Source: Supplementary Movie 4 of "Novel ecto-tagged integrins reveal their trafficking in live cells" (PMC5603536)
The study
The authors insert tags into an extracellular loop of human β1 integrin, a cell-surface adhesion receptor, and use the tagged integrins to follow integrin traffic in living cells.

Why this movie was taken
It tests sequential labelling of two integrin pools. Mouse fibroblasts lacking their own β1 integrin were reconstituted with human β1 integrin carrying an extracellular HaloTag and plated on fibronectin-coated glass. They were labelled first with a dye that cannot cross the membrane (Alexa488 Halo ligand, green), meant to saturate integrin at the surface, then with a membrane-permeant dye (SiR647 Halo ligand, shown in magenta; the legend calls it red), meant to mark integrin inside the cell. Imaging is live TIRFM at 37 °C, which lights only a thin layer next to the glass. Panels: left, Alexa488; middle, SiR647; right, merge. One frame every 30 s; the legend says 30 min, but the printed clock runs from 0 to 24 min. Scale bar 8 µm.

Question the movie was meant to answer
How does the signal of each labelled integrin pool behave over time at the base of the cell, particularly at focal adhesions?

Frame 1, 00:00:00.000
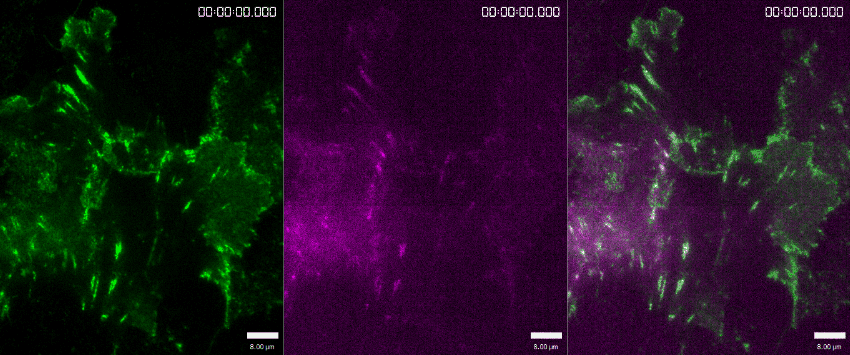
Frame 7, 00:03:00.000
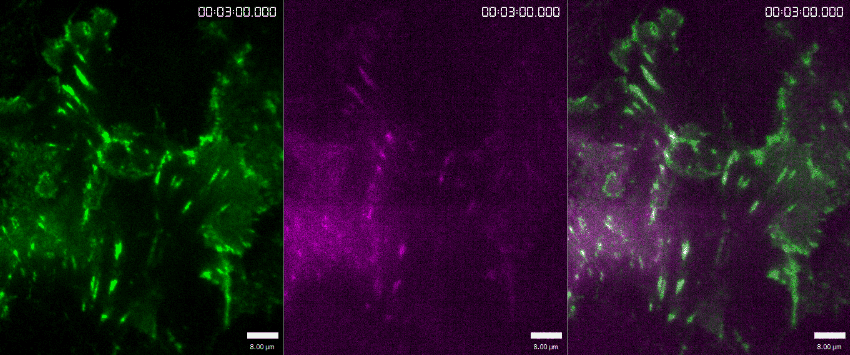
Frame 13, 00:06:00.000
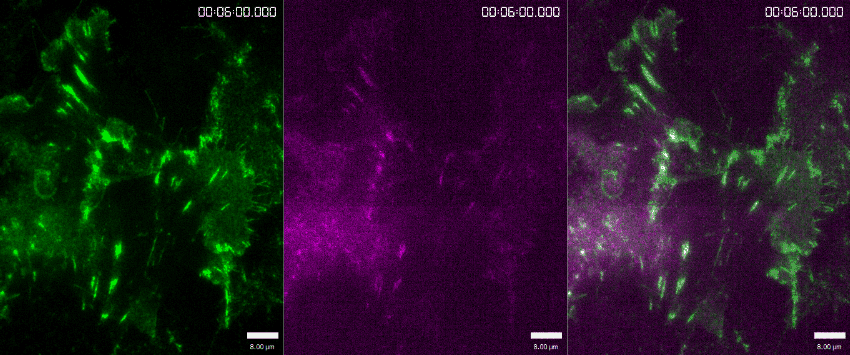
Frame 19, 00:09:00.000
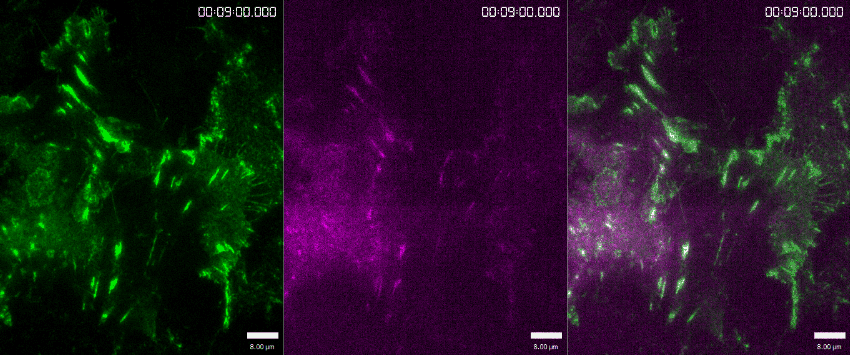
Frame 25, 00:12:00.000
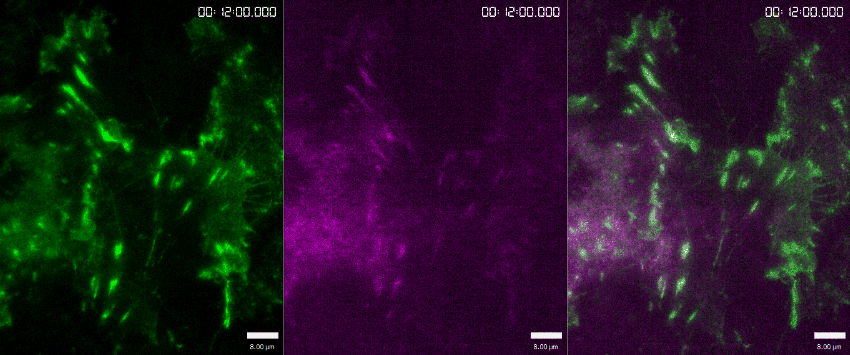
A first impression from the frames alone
A speckled integrin patch opens into a ring, pauses, expands and disperses. Frames: an Alexa488-integrin patch opens into a ring by 3 min, holds its size, widens from about 7 to 10 µm between 7 and 9 min and fades by about 11 min. SiR647 shows no clear matching ring. Knowledge: podosome rosettes and ventral actin waves can form expanding rings. Inference: the pause before expansion suggests a two-stage structure. A ring built mainly from surface-labelled receptor would differ from adhesions carrying both labels, though the haze may hide a weak SiR647 rim.

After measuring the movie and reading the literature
Surface integrin ring grows under one cell
Under one fibroblast a small patch of surface-labelled adhesion receptor opened into a ring, held its size for about two and a half minutes, widened slowly to about 9 µm and faded, possibly the receptor side of a known kind of actin wave on the cell's underside, although actin was not imaged.

What cannot be tested comes first: there is no actin or membrane marker, so the cause of this structure and its molecular identity are inferred. It is one event in one cell.

The event itself is real. Beneath the left fibroblast, inside its edge, a speckled patch of surface-labelled β1 integrin opens into a disc with a bright rim, stops growing, then spreads and fades. Its diameter goes from 5.0 to about 6.3 µm, stays there from 2.5 to 5 min, and then grows to 9.4 µm by 9.5 min. Five of five tracing settings give the pause. It is shorter than the first reader wrote, and expansion starts about 1.5 min earlier. The rim is incomplete: weak or open at the right during the pause. Contrast halves between 7 and 10 min while four of four adhesions keep theirs, so the fading is biological or a height change, not focus; the final loss coincides with defocus.

The second dye was measured. The SiR excess at the rim is -1.5 grey levels, indistinguishable from zero in this haze (null SD 1.5-1.7). A rim with 12-15% of the Alexa signal would have read +3.5 to +4.8. Three of three non-adhesion regions measured in the same frames carry SiR at 12-25% of Alexa, though one lies beside adhesions. The reader's impression therefore holds, but its meaning is open. The paper says SiR is internal at the start, which alone predicts a ring without it; edge protrusions bring SiR-bearing cytoplasm with them; and displaced endoplasmic reticulum could hide a weak rim.

The best reading is an adhesive ventral actin wave seen through its integrin. The nearest paper opened describes integrin following ventral actin waves, with membrane drawn to the glass, including in primary mouse fibroblasts. Another describes expanding, β1-associated ventral rosettes lasting minutes in breast cancer cells. Against it: the ring is slow, 0.35-0.37 against 1.61±1.06 µm/min, it stood still for 2.5 min whereas those waves always moved, and it was not seen again. Hours-long podosome rosettes fit poorly. Membrane settling alone remains possible.

The source paper does not mention the ring in the passages read; Fig. 7 and Supplementary Figs 8 and 9 do not show it. It did not recur in the one other movie long enough. What is left as new is one live β1 example with a pause and no measurable SiR rim: a new case of a known kind. Whether such waves use only resident receptor needs markers and several rings.

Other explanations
1. Membrane approach alone, without integrin enrichment: about 22%. For: TIRF brightness depends on height; the ring borders a dark, possibly lifted zone. Against: SiR did not rise measurably over the whole disc (-0.1, null SD 2.0) or rim, as it should if the whole cytoplasm came closer; but haze noise is large. Not excluded.
2. Strict podosome rosette: about 7%. For: size 5-20 µm, integrin. Against: median life of de novo rosettes 204 min in Src-transformed fibroblasts, here about 11 min seen.
3. Neighbour's protrusion under the left cell: about 7%. For: lobes at the edge, open right side. Against: no visible neck in the frames viewed.
4. Focus, bleaching or display artefact: about 4%. Against: 4 of 4 adhesions do not follow it. Affects only the end.

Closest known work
Nearest: PMC3206032 (Case & Waterman 2011; opened, passages): integrin waves follow ventral F-actin waves, TIRF, fibronectin, in U2OS, B16 and, infrequently, MEFs. Same: cell type, place, time scale, integrin. Differs: αV imaged in the passages read, faster mean, always moving, no two-pool label.
PMC4370635 (Marchesin 2015; opened, passages): ventral rosettes expand outward, disassemble in minutes, β1 associated. Differs: breast cancer cells with active ARF6 or EGF; β1 in fixed cells.
PMC5765046 (Kuo 2018; opened, passages): Src-fibroblast podosome rosettes, much longer-lived.
PMC5481797, PMC4289068 (search results only): circular dorsal ruffles, dorsal.
Left as new: one live β1 example with a 2.5 min pause and no measurable SiR rim.

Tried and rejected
Threshold segmentation jumped to a neighbouring adhesion cluster after fr 6. Circle fit locked onto rim segments in fr 12-17. Automatic ring detector picked adhesions and missed the known ring: its negatives do not count. SiR comparisons after fr 28 dropped because SiR rises everywhere, about 53 to 72. Raw rim-minus-outside SiR dropped: haze, and a step in the SiR panel near y=205. Dynamic SiR/Alexa slope (ring -0.034 against time-shift null 0.024±0.035) is not relied on, because an 'empty' background box gave 0.132. My first draft said the outline was closed and that adhesions did not change; the first is now narrowed, the second measured.

